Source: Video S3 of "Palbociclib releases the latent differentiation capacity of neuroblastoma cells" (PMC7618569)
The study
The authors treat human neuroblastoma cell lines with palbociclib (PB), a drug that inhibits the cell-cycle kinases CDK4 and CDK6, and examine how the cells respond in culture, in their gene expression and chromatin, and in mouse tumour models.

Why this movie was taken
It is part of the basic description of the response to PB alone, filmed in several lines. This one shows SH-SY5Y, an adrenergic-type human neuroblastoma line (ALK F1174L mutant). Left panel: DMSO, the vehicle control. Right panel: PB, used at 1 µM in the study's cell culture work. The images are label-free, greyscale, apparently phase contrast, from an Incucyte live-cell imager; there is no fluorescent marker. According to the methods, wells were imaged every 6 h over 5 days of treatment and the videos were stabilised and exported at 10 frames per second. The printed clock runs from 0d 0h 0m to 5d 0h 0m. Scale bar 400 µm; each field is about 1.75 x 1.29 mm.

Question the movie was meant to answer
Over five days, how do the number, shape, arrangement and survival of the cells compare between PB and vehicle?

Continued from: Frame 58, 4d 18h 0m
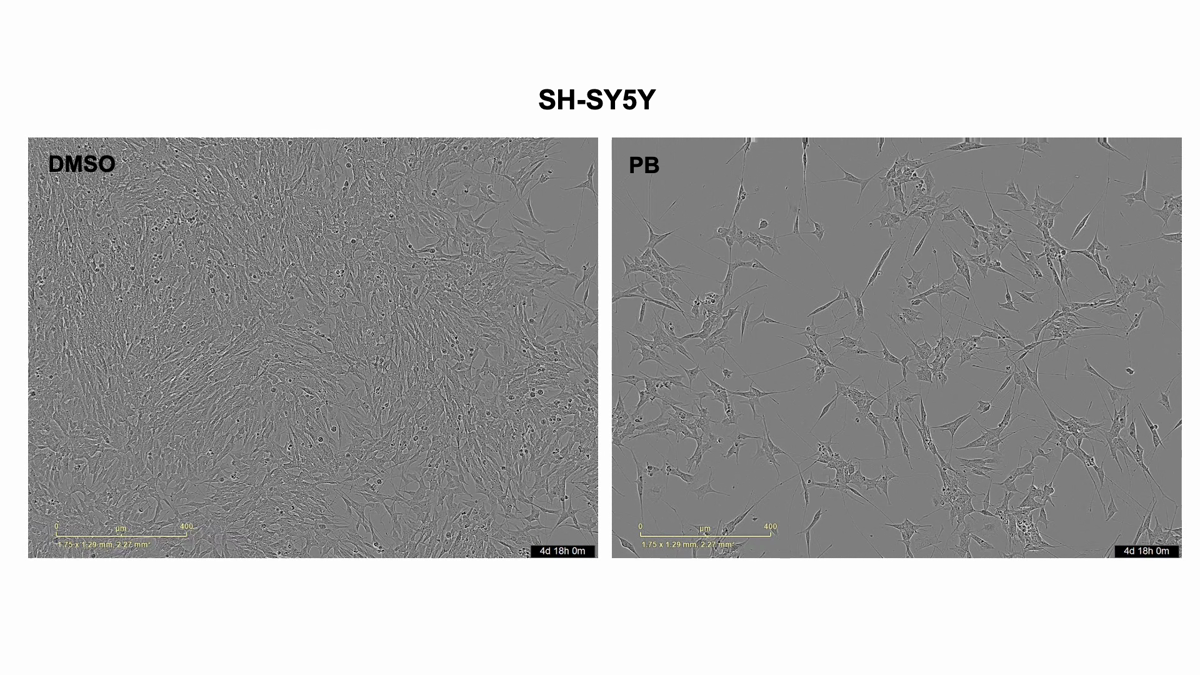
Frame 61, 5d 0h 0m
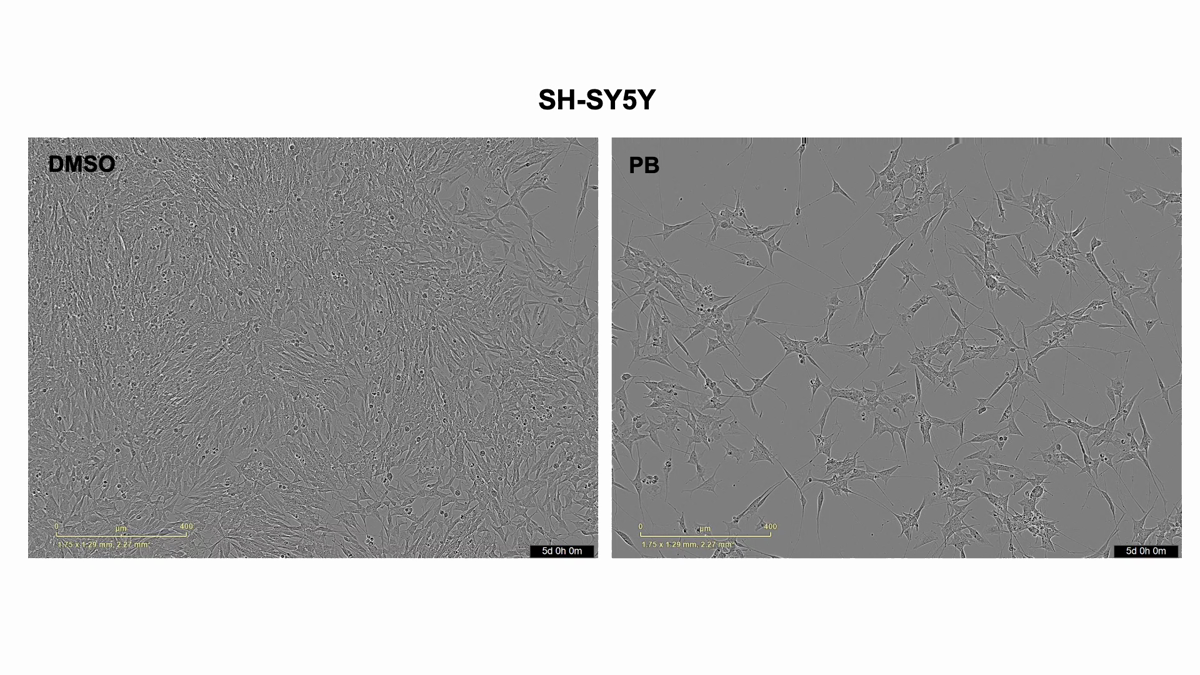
Vehicle cells end the five days as a nearly continuous, locally aligned sheet, covering over five times their starting area, with more elongated cells now moving into the upper right corner, the last sizeable opening. Streams in the middle fan out more than at 4d 18h, so close packing guides neighbours without locking them in place. The line of dark bodies in the upper left has broken up while others are scattered elsewhere, which fits continuing division plus some death or shedding.

Palbociclib-treated cells still leave about half of their substrate open, at roughly 2.8 times their starting area. Their slow late gain continues, and rounded bodies are again numerous, several in pairs, so some cells may be dividing. The right-hand diagonal chain has shortened and the upper group has loosened. The left-hand knot has spread into two neighbouring clusters of rounded bodies and the lower-right patch also remains; such long-lived clusters suggest local death or loose attachment rather than mitosis.

G1 restraint through CDK4/6 inhibition, after roughly one round of growth, best explains this motile, sparse but mostly surviving population, even allowing for its lower start. Elongation and frequent fine processes suggest neuronal differentiation, but shape alone cannot establish it.

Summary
SH-SY5Y cells normally pass from G1 into S phase when cyclin D–CDK4/6 phosphorylates RB and releases E2F. Palbociclib is known to block this step, and 1 µM raises the G1 fraction of neuroblastoma lines within 24 h (PMC4518532), while movement and adhesion can continue without it.

For the first day and a half, cells in both wells spread, migrated and rounded, and both populations grew alike, to about twice their starting area, so drug-treated cells already past the block probably divided. Rounding was the first difference: from 1d 6h vehicle held two to three times more rounded bodies. Growth parted from about 1d 18h. Vehicle cells repeatedly rounded and respread, their islands merged from 1d 6h to 3d 6h, and spindle cells bridged most of the central gap by 4d 0h. From 3d 0h they aligned into streams, forming a nearly continuous sheet by 5d 0h.

Palbociclib-treated cells levelled off at just over twice their start from about 2d 0h to 3d 6h. From about 2d 0h many were slender, with long, fine processes. Their colonies loosened into changing groups, and contacts were remodelled to the end. In the last day their area and rounded bodies rose slowly again.

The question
The movie answers this partly. Number and arrangement are clearest: vehicle cells end at over five times their starting area, a value limited by the filled field, while PB cells reach about 2.8 times and leave about half the substrate open. The vehicle field began about 1.3 times denser, too little to explain this. Proliferation was restrained after roughly one round of growth rather than stopped at once or completely. Shape is suggestive: PB cells look more elongated, with frequent fine processes (2d 0h onward), but vehicle cells make some too, and crowding hides others. Related work reports neuronal differentiation with palbociclib in neuroblastoma lines (PMC12553970). Survival looks good, without widespread detachment, though a few long-lived clusters of rounded bodies suggest low-level death. G1 arrest, senescence and neuronal differentiation need markers, counts and replicate fields.

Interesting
1. Palbociclib-treated colonies loosen into small groups: compare the left colony, and partly the lower one, at 0d 0h and 3d 18h. Cell-cell adhesion may weaken, or migration may outpace replacement by daughters. The same study's IMR-32 film shows the opposite under PB, compact aggregates with radiating processes, so dispersal is not a general effect of the drug. Track cells at matched density, stain N-cadherin, and compare another G1 block.

2. Long processes differ in lifetime. Many come and go within 6 to 12 h, but one at the left edge kept much the same course from 2d 0h to about 4d 0h, and one at the upper right from 1d 12h to about 2d 12h. They may be neurites, or tethers with anchored tips drawn out as cell bodies move. Remodelling is certain, identity is not. Image every 10 minutes, stain βIII-tubulin, MAP2 and tau, and test persistence after washout.

3. Rounded PB bodies roughly double between 4d 0h and 5d 0h as occupied area creeps up. Some cells may escape G1 by another route, such as CDK2, or some may be dying; both are guesses. EdU, phospho-histone H3 and cleaved caspase-3 on day 5 would separate them. The same stains would show whether the rounded bodies in the crowded, aligned vehicle sheet (3d 0h to 5d 0h) mean weak contact inhibition of division.

